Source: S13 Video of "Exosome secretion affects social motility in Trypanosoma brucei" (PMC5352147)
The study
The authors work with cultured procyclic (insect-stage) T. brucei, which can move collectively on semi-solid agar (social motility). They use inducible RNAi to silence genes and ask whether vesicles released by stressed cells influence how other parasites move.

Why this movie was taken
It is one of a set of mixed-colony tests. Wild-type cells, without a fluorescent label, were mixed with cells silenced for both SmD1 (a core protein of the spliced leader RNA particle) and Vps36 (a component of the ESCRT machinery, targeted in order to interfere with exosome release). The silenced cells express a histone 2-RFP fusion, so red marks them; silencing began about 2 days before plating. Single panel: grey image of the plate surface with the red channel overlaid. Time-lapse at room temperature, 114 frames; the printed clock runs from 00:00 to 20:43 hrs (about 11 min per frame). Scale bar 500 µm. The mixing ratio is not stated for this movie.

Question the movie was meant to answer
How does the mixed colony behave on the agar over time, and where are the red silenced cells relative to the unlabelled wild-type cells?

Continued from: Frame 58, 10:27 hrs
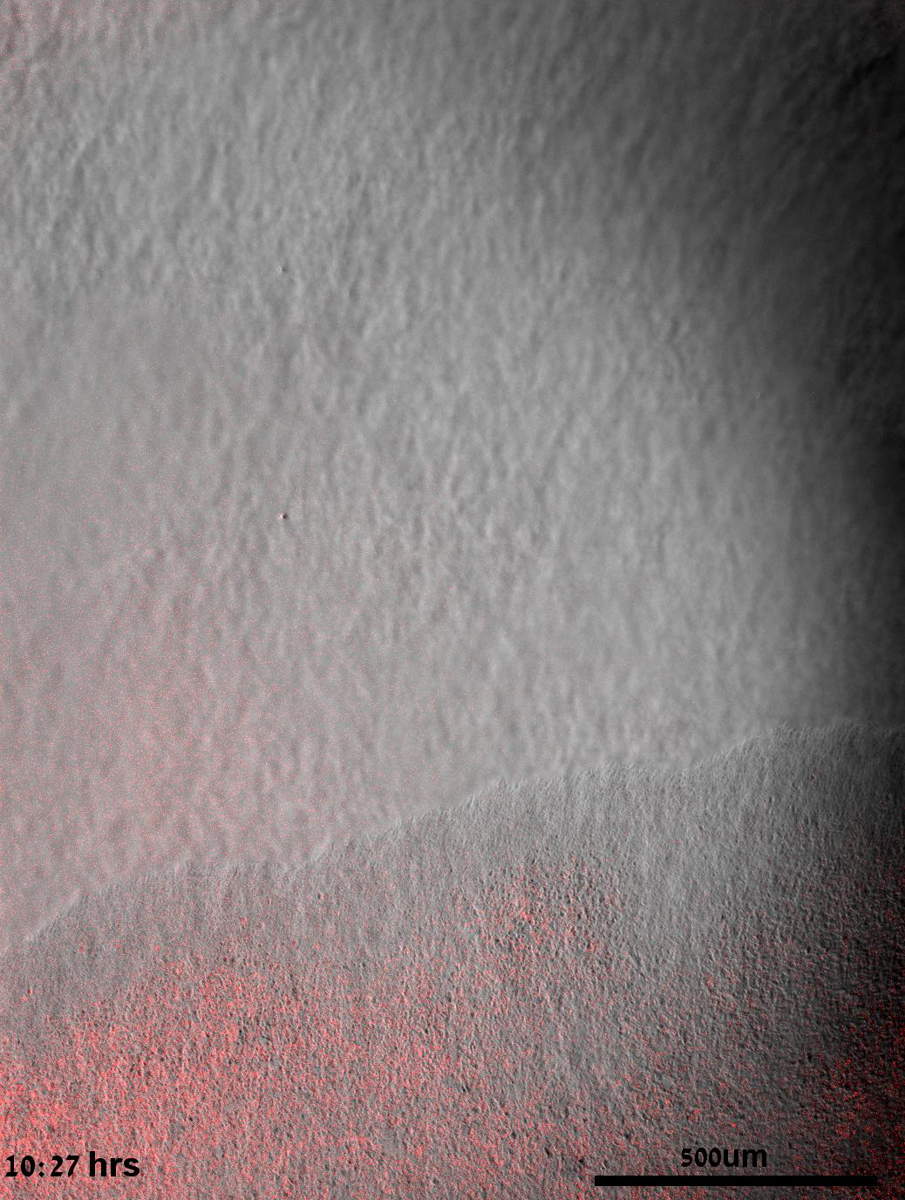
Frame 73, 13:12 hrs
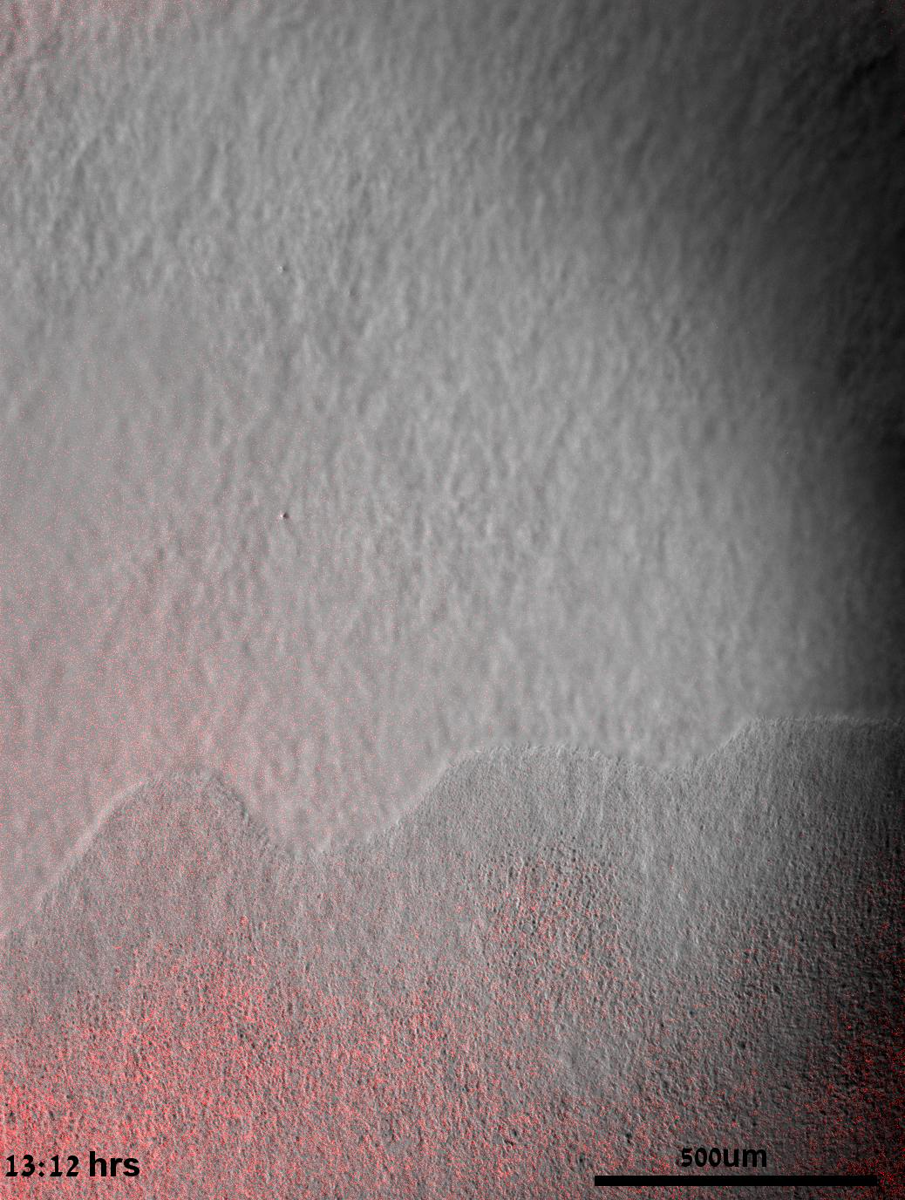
The colony has switched from slow creep to localized group advance, led by its wild-type-rich rim. On the left flank one sector of the front gains only about 40 µm until 12:17, then bulges into a broad, rounded projection, gaining another 130 µm or so in under an hour. A broader central lobe advances roughly 60 µm, while the cleft between them stays pinned beside the same agar specks. Such uneven acceleration is hard to explain by uniform growth pressure, which I favoured earlier. Probably many aligned cells push together until the fluid film's edge gives way locally, although local wetting of the agar could contribute.

Silenced cells do not lead. The dense histone-RFP border advances little, with some scattered nuclei reaching perhaps 20–40 µm into the base of the bulge. Its faint diffuse signal resembles the haze over bare agar, so it does not show silenced cells at the tip. Their presence thus does not prevent outward movement here; weak motility could explain their lag, but without a wild-type-only colony, any delaying effect remains untested.

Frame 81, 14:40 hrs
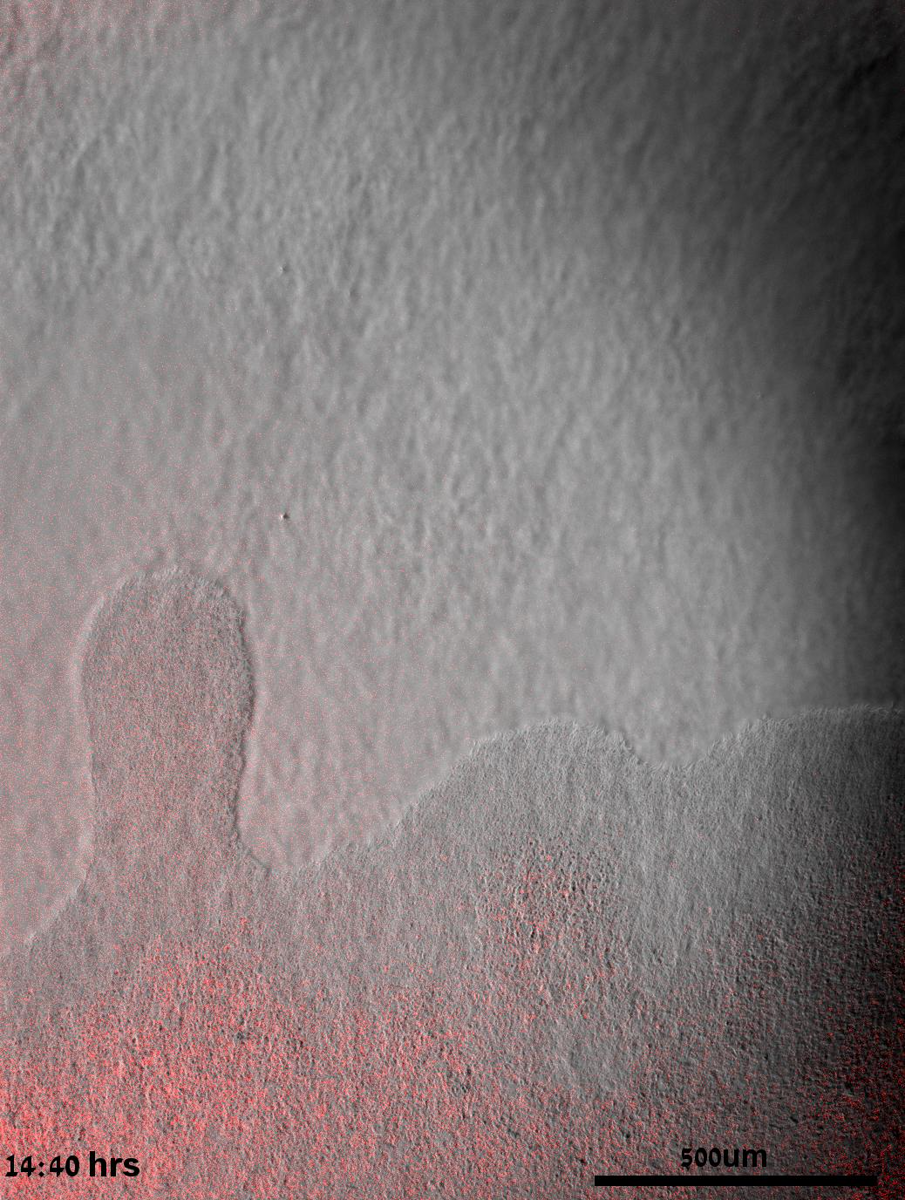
The wild-type-rich bulge has become a true multicellular projection, driven by sustained outward migration. Its tip advances about 350 µm in 88 minutes, speeding up early and then holding near 4 µm/min. Its sides stay roughly parallel, about 260–300 µm apart, while the cleft beside it stays put or recedes slightly. I had suggested that the film's edge gave way; that may have started the bulge, but such steady advance suggests that swimming cells keep pushing at the tip, with the surface film probably keeping them together as a column. Cells probably feed in from the adjoining rim, and the slight recession of the cleft fits that.

Silenced cells are largely left behind: the dense histone-RFP border stays just below the projection's base, and no distinct nuclei are resolvable in its head, though faint signal cannot exclude a few. A bulk flow from deep in the colony should have carried them forward, so recruitment is probably from the rim and favours motile cells. The neighbouring lobe gains only about 40 µm, so the advance remains local.

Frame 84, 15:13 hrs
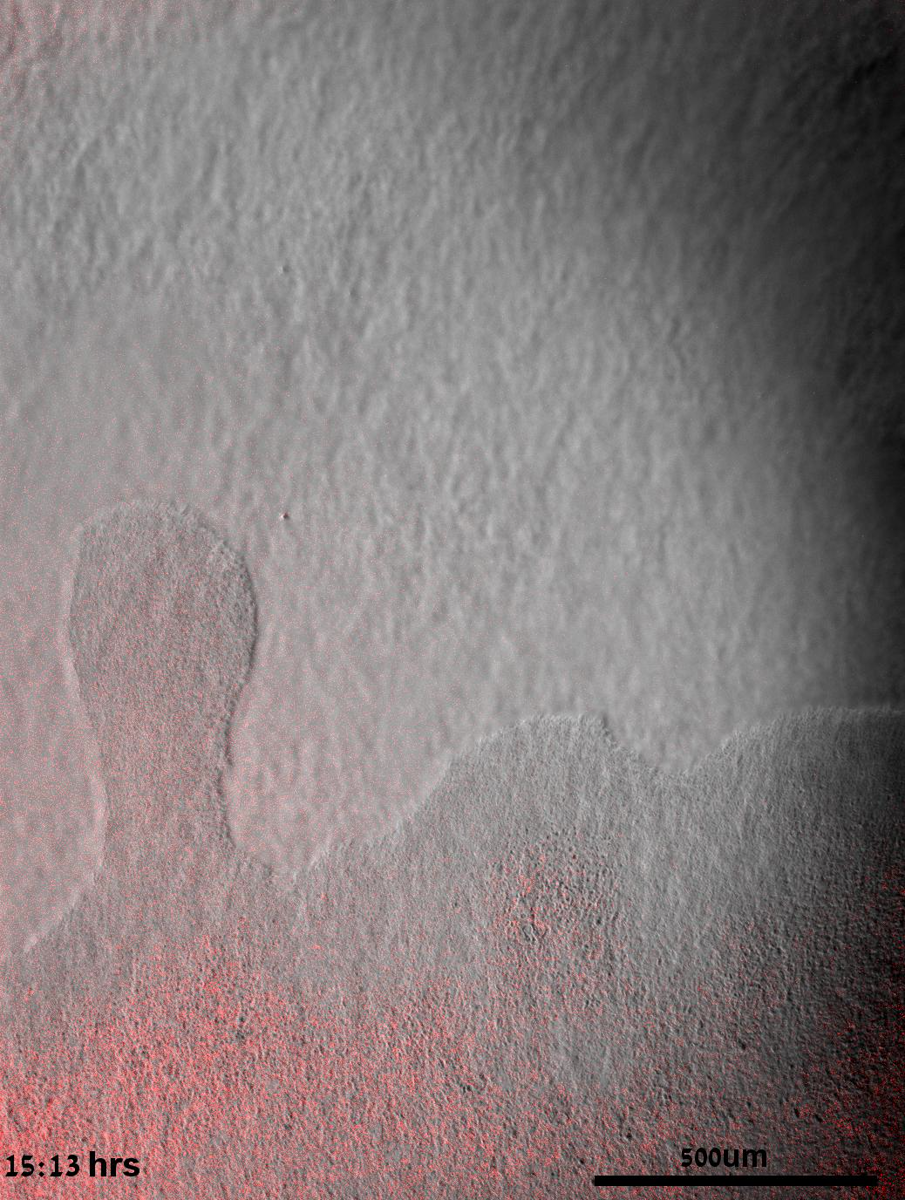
The projection keeps migrating as a group but now draws cells forward faster than the colony refills its base. Its tip gains about 115 µm in 33 minutes, a steady 3.5 µm/min or so, slightly below the earlier rate. The head broadens to roughly 330 µm while the neck narrows from about 250 to 210 µm, so the near-parallel sides I described have given way to a club shape.

The swelling head encloses considerably more area than the neck gives up, so cells, fluid or both must still be entering. The adjoining rim is a likely source, since the colony edge on the far side of the base falls back by about 20 µm. Surface tension of the film probably helps round the head and pinch the neck; thinning of the cell layer could also contribute.

The dense histone-RFP border stays put below the base, with no clear stream of silenced nuclei entering the neck. Even this strong local outflow does not visibly carry them along, which supports selective recruitment of motile rim cells. The central lobe barely advances.

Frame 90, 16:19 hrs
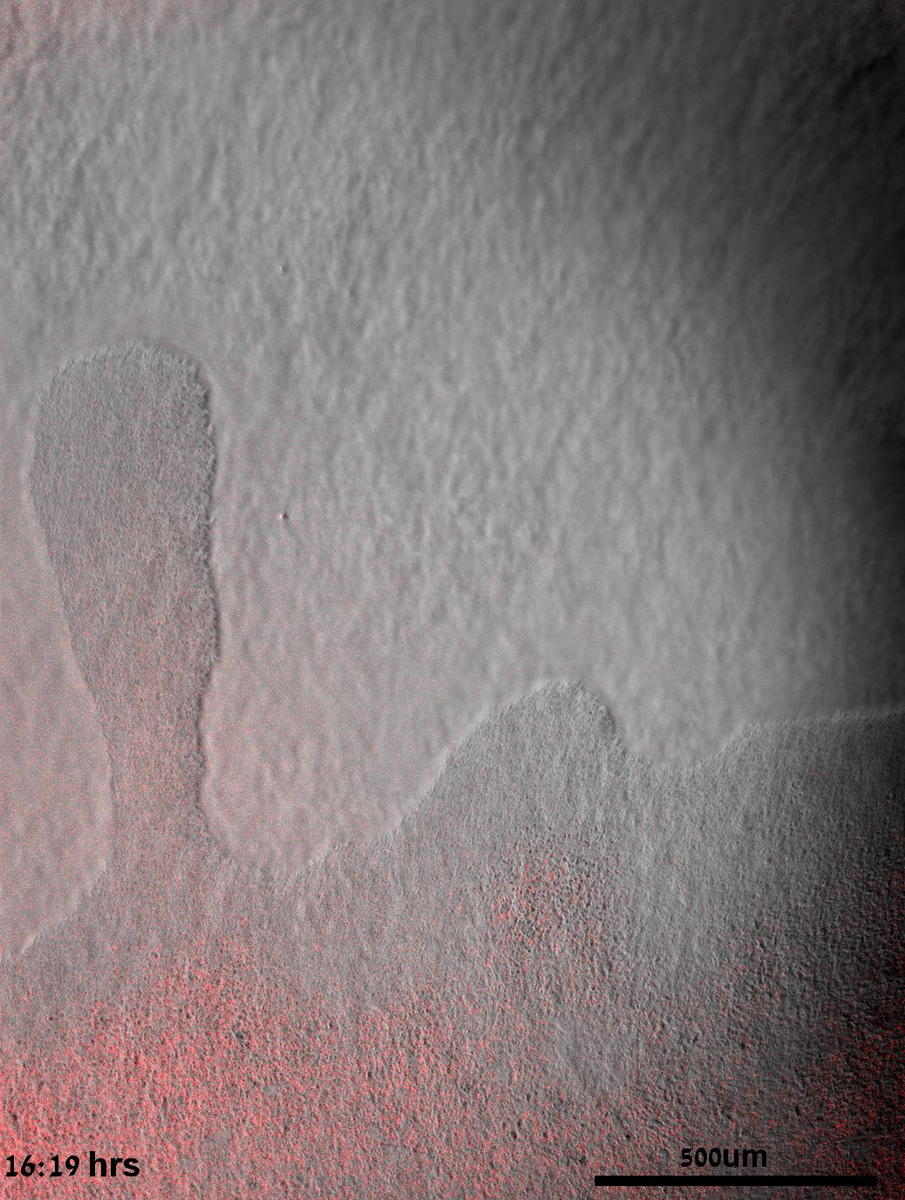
The projection keeps migrating as a group but veers away from the neighbouring central lobe. Its tip gains about 280 µm in 66 minutes, roughly 4 µm/min, so the slight slowing I noted was not the start of a decline. The lead passes to the far flank of the head, while the shoulder facing the lobe lags, then draws in by some 60 µm. Avoidance of the neighbour could explain this, as could a turning bias or local agar wetting.

The neck thins to about 160 µm as the column lengthens. Column area still grows, so some inflow probably continues while cells already inside are spread farther forward.

The central lobe gains about 60 µm and sharpens, so wild-type-rich cells may be starting a second projection.

The dense histone-RFP border stays behind. Faint diffuse signal does not travel with the head, which looks less tinted as it advances; that favours background haze over many hidden silenced cells.

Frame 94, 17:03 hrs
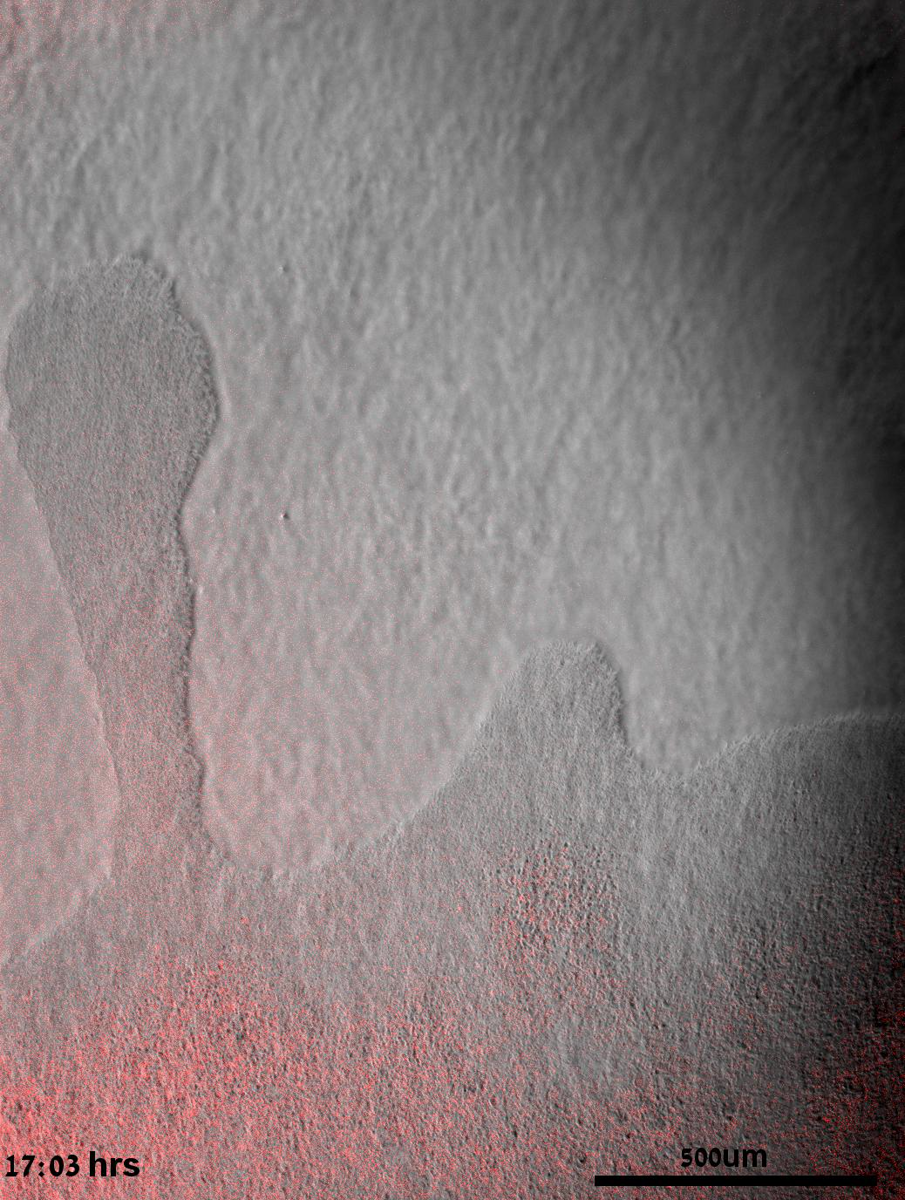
The projection keeps migrating while its cells gather in the head, and a second projection is now emerging from the central lobe. The first tip gains about 155 µm in 44 minutes, roughly 3.5 µm/min, perhaps slowing at the end. The head widens to about 380 µm, and a waist cuts in by some 60 µm behind it on the lobe-facing side, as if cells move forward faster than they are replaced; film surface tension probably helps shape it.

The head now bulges on both flanks and the leading point is no longer on the far flank, so the turn away from the lobe that I described has not been sustained, weakening the avoidance reading.

The lobe's tip gains about 70 µm, faster than before, and narrows while the edge just beyond it recedes slightly, suggesting recruitment from the neighbouring rim. The RFP-rich patch beneath it, like the main silenced population, does not advance with the tip, so the same exclusion of silenced cells holds in a second outgrowth.

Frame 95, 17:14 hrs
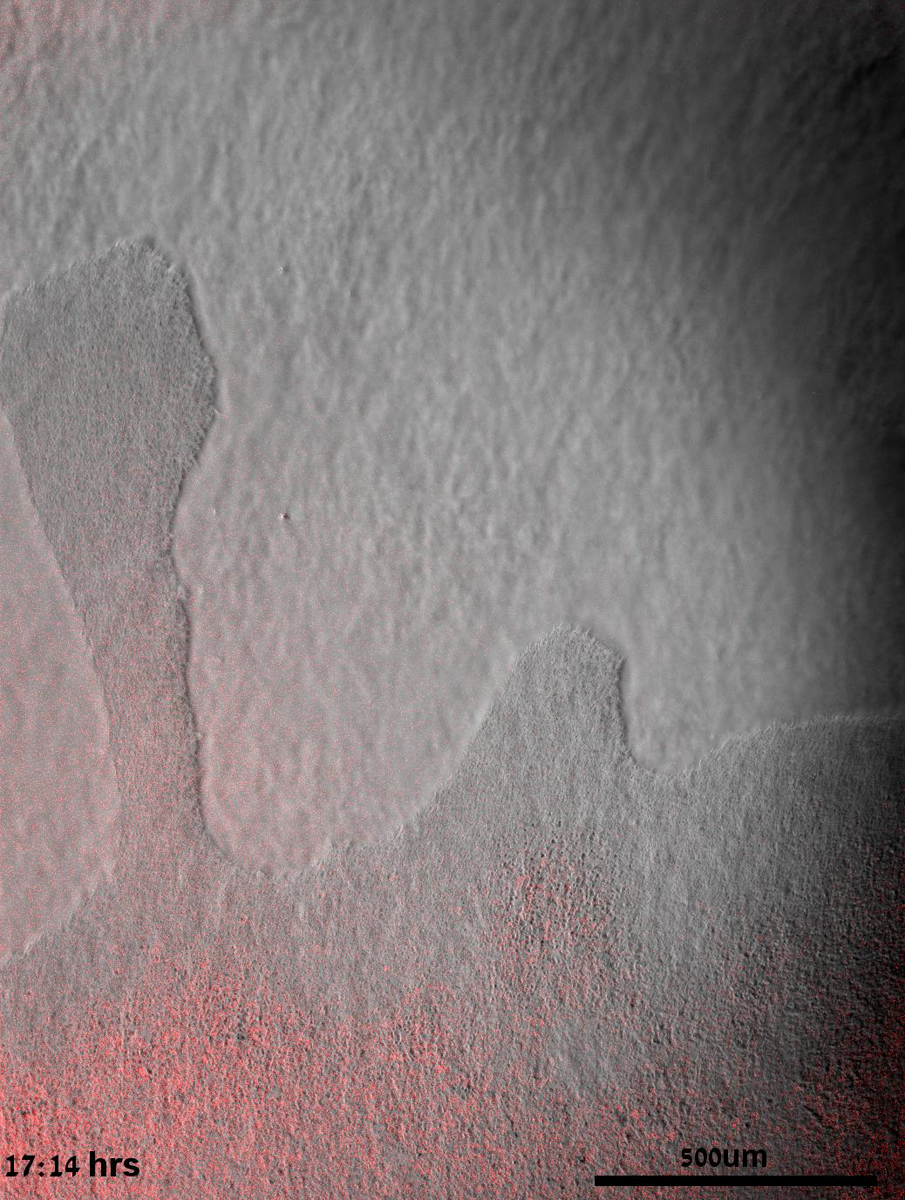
The wild-type-rich cells keep migrating on two fronts, with the younger projection now about as fast as the older one. Against unmoved agar specks, the central lobe's tip gains roughly 30 µm in 11 minutes, close to 3 µm/min and nearly double its recent average, and tapers from a blunt end to a point. Its cells are probably becoming better aligned outward, though one interval cannot establish sustained acceleration.

The first projection also gains about 30 µm at its tip, so the slight slowing I suspected may be real. Its head spreads on the outer flank until it leaves the field, while the flank facing the lobe hardly moves and the waist deepens slightly. Some propulsion may be going into widening, and this sideways bias modestly revives the avoidance idea without proving it.

The dense histone-RFP border and the patch beneath the lobe hold their places, so silenced cells still show no resolvable recruitment into either outgrowth.

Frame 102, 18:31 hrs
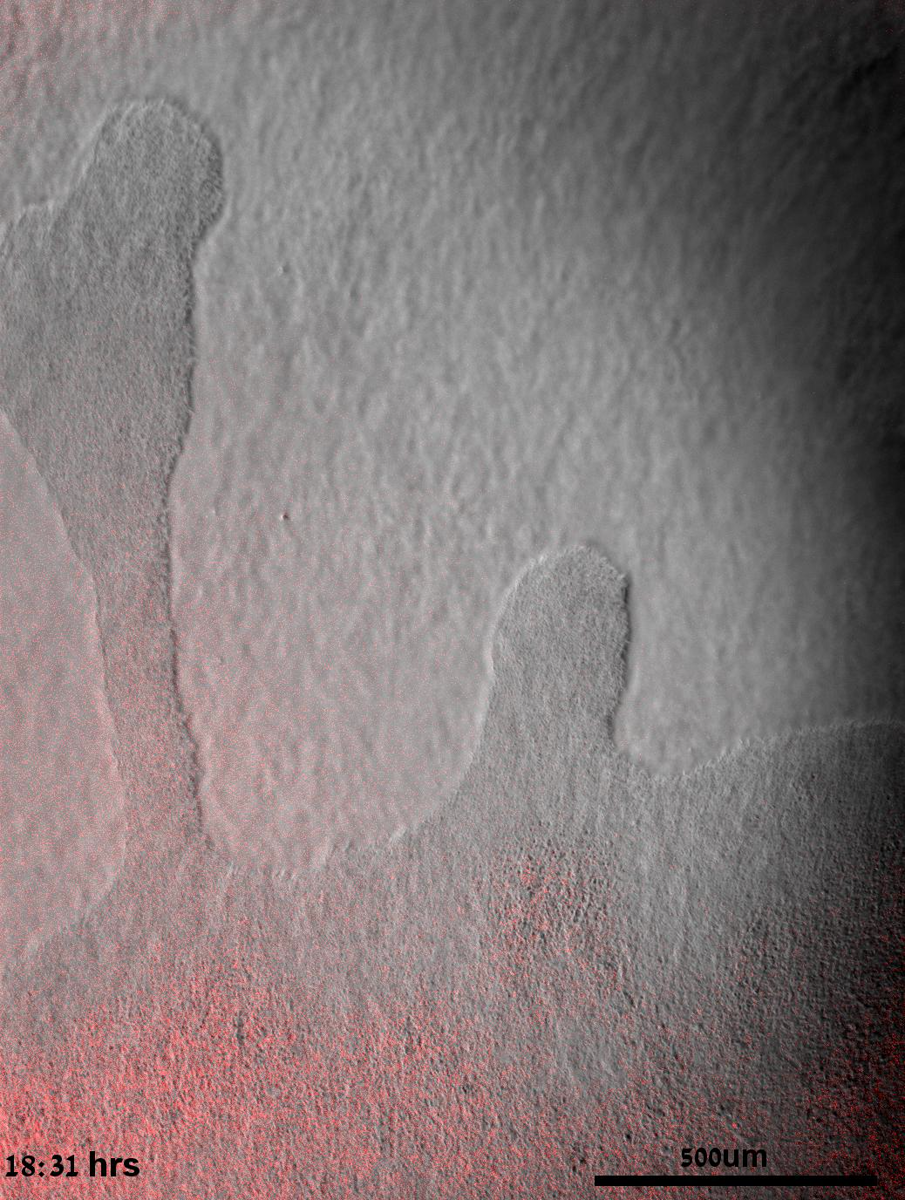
Both projections keep migrating, but the older column's head is reshaping and may be starting to divide. Its tip gains about 245 µm in 77 minutes, mostly at 3–4 µm/min and slower in the last interval. A rounded finger pulls ahead on the lobe-facing side, leaving a shoulder and shallow notch on the outer flank, so cells there probably follow a separate local heading. The leader is thus on the side nearer the neighbour, and the avoidance idea I revived looks weak, at least across this roughly 500 µm gap. The neck thins to about 125–130 µm, suggesting its cells still move forward faster than the base replaces them.

The younger projection gains about 140 µm, near 2 µm/min, so its earlier burst was not sustained. It rounds from a point into a column about 235 µm wide while its base narrows on one side, repeating the first one's development.

The histone-RFP border and patch stay put, so silenced cells still show no visible recruitment.

